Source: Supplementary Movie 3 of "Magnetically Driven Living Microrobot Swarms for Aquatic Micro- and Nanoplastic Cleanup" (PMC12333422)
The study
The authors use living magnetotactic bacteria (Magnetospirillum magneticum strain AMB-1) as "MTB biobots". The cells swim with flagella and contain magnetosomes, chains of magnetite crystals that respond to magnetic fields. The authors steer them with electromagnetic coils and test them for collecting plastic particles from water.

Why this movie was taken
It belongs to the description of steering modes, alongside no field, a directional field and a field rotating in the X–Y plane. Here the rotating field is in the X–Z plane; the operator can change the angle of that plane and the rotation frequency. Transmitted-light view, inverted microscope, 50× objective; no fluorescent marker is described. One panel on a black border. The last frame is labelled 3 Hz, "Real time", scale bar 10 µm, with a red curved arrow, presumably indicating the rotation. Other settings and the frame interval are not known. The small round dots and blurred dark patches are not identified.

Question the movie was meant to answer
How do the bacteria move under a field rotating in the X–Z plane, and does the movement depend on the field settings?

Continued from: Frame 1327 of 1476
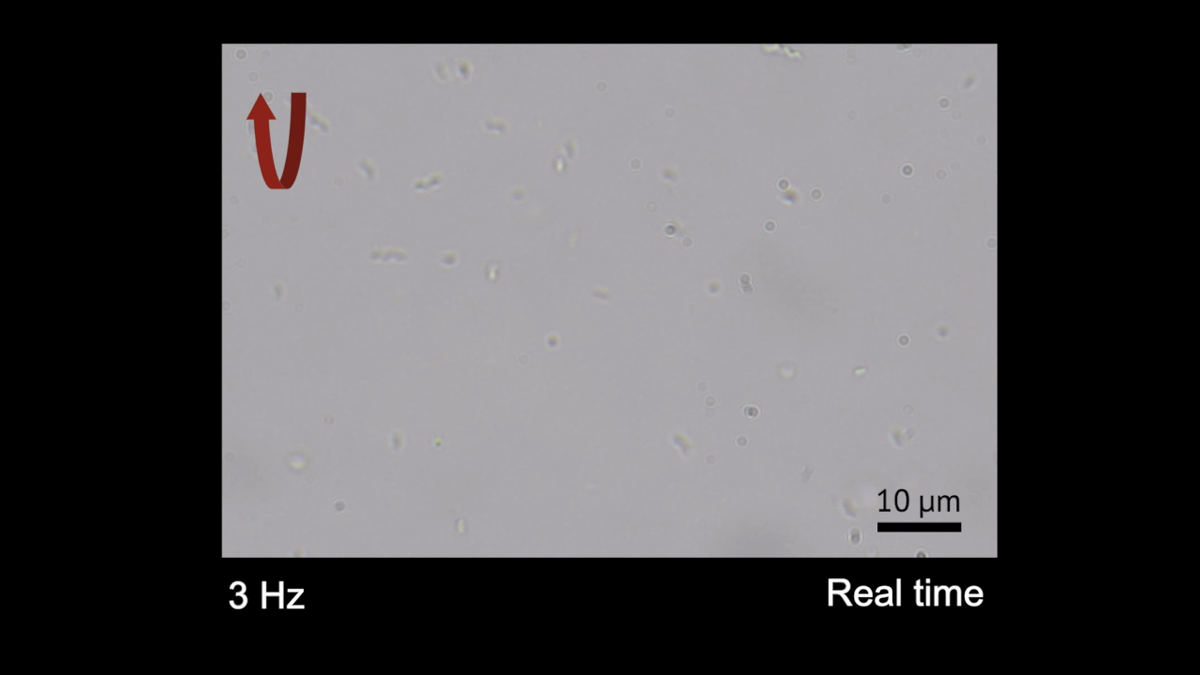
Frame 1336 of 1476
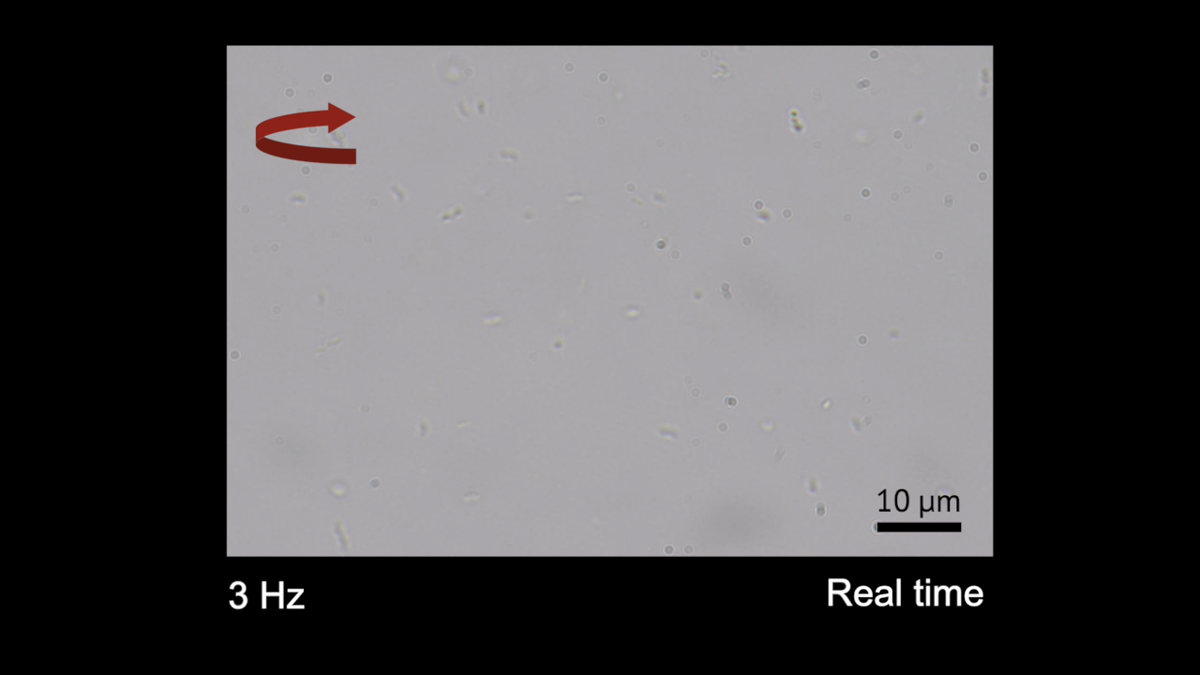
The bacteria respond to a fourth 3 Hz plane, another quarter turn away, and for once their back-and-forth swimming is visible. Several mobile cells lie flat near the new arrow's axis. One cell near its old place has turned from oblique to flat, and a compact spot lengthens into an aligned rod, as torque on the magnetosome chains predicts. These changes begin just before the arrow is redrawn, probably because the footage cuts slightly earlier; the view also widens without rescaling its bar, so distances are approximate.

At least four cells move about 2 µm toward the arrowhead, then about 1 µm back. The lengthening cell and a thin wavy one go the opposite way. Opposed, reversing travel fits flagellar swimming bent into small loops, with cells differing in swimming direction; uniform flow or shared rolling alone would not do this. One bright cell advances about 4 µm without returning, so some net travel remains possible. Several oblique or steep cells and the ringed bodies stay fixed.

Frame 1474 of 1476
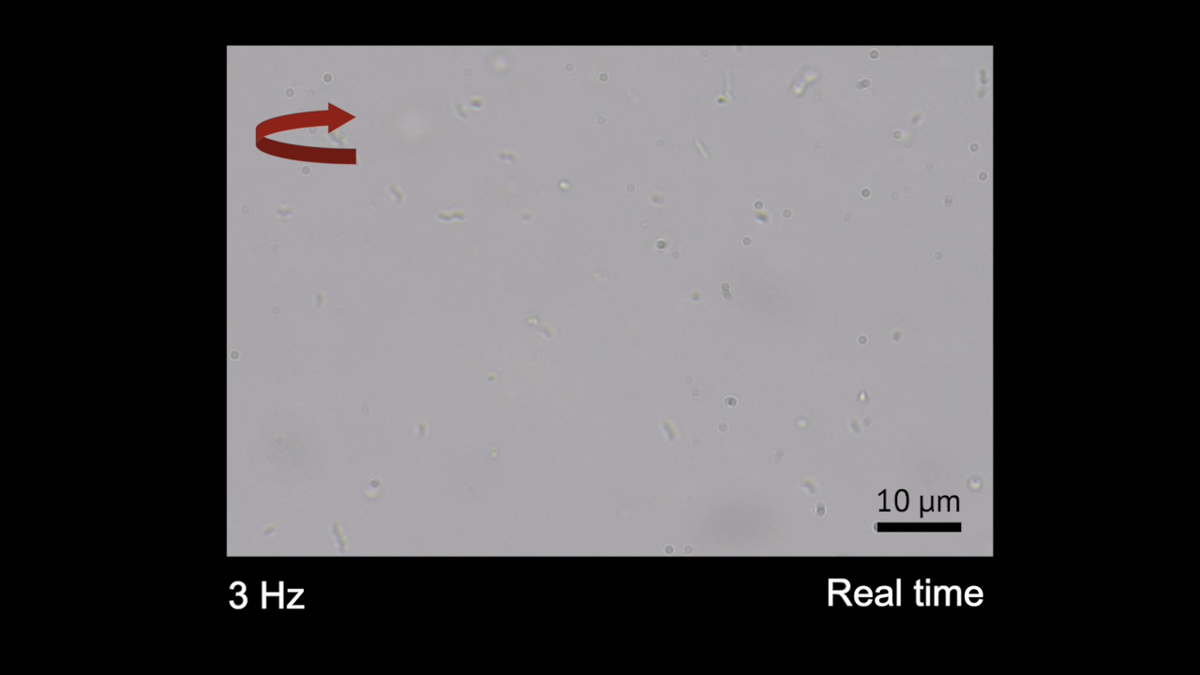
The bacteria keep tumbling in this fourth 3 Hz plane. The clearest follower changes from aligned rod to dot and back to a rod, ending about 2 µm away; another alternates between rod and spot nearly in place. The best-followed cells swing about 1.3 µm either way along the arrow's axis once every 7.6 frames, one turn per field cycle, and one swings nearly opposite to the others. This fits torque on the magnetosome chains folding flagellar swimming into tight loops, in cells of both swimming directions.

Most free cells, including blurred ones, also advance about 4-8 µm toward the arrowhead over roughly 6 s, while attached cells stay put; the most defocused travels about 13 µm. Rolling near glass should weaken with distance, so slow flow is at least as likely. The thin wavy cell instead swims steadily along its own oblique axis, away from the arrowhead, and leaves. A long segmented cell pivots in place, probably tethered.

Overall, plane angle sets the tumbling axis and frequency sets the turning rate and loop size. Frequency-steered travel is not established, because the advance did not follow the arrow in every plane.

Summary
AMB-1 cells swim with flagella while a field turns their magnetosome chains, and the cell bodies with them. The image was held still until just before frame 211, when aligned rods moved together. At 0.5 Hz (211–808), cells tipped between flat rods and end-on spots, one full turn about every 46 frames, and their flat axis followed each new plane at 358, 520 and 670. If that turn is the labelled 2 s, about 23 frames pass each second. Free cells swam round vertical loops of about 4.7 µm radius, at about 15 µm/s, nearly all in phase. At 3 Hz (895–1474), in a new area, the best-followed cells turned once every 7.6 frames, in loops of about 1–1.4 µm, through planes changed at 1042, 1186 and about 1336.

The ringed bodies are dirt in the optics: the same constellation appears in the authors' other movies. Only cells attached to the glass can report sample drift. The unchanged scale bar makes 3 Hz distances good to about 10%.

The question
Under X–Z rotation the bacteria tumble end over end while continuing to swim, so their paths become vertical loops. Movement depends on plane angle: loops and flat rods follow each new axis (517, 667, 802), and individual cells turn toward a new one at 1186. It also depends on frequency: turning is six times faster at 3 Hz, matching the field, and loops are about four times smaller, as expected when thrust is redirected faster. At 3 Hz this rests on about a dozen cells; many others were attached, blurred or irregular. Steered net travel is not established. At 0.5 Hz cells return near their starting points in all four planes. At 3 Hz most advance toward the arrowhead at 1039 and 1474, but drift across the arrow at 1183 and in mixed directions at 1327, so flow could explain it as well as rolling.

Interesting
1. At 0.5 Hz nearly all followed cells swung in phase, so they swam toward the same magnetic pole, whereas at 3 Hz, in another area, a minority swung nearly opposite. Earlier work with AMB-1 reported no preferred polarity (PMC10016748), while in a related species polarity depends on culture conditions (PMC13154873). Confidence is high for the shared phase and moderate for two polarities at 3 Hz. A static field reversed once, with each cell's swimming direction scored, would test it; non-flagellated magnetic cells under rotation would isolate rolling.

2. Long, segmented cells followed the 3 Hz field poorly (1327, 1474). Rotational drag rises steeply with length, while AMB-1 magnetic moment showed no obvious correlation with length (PMC3861366), so cells nearing division could lose step first. Confidence is low to moderate, since tethering or weak magnetism would look similar. High-speed imaging during a frequency sweep, relating step-out frequency to cell length and magnetosome number, would test this.

3. Some cells swam along their own axis despite the field (802, 1183, 1474), at about 10–14 µm/s where measured. They did not swing with the others, which argues against an oscillating flow as the cause of the loops. They may have few or poorly aligned magnetosomes, making part of the population unsteerable. Confidence is moderate that they are weakly magnetic, low about the cause. Magnetic separation, or tracking cells and then imaging their magnetosomes, would test it.

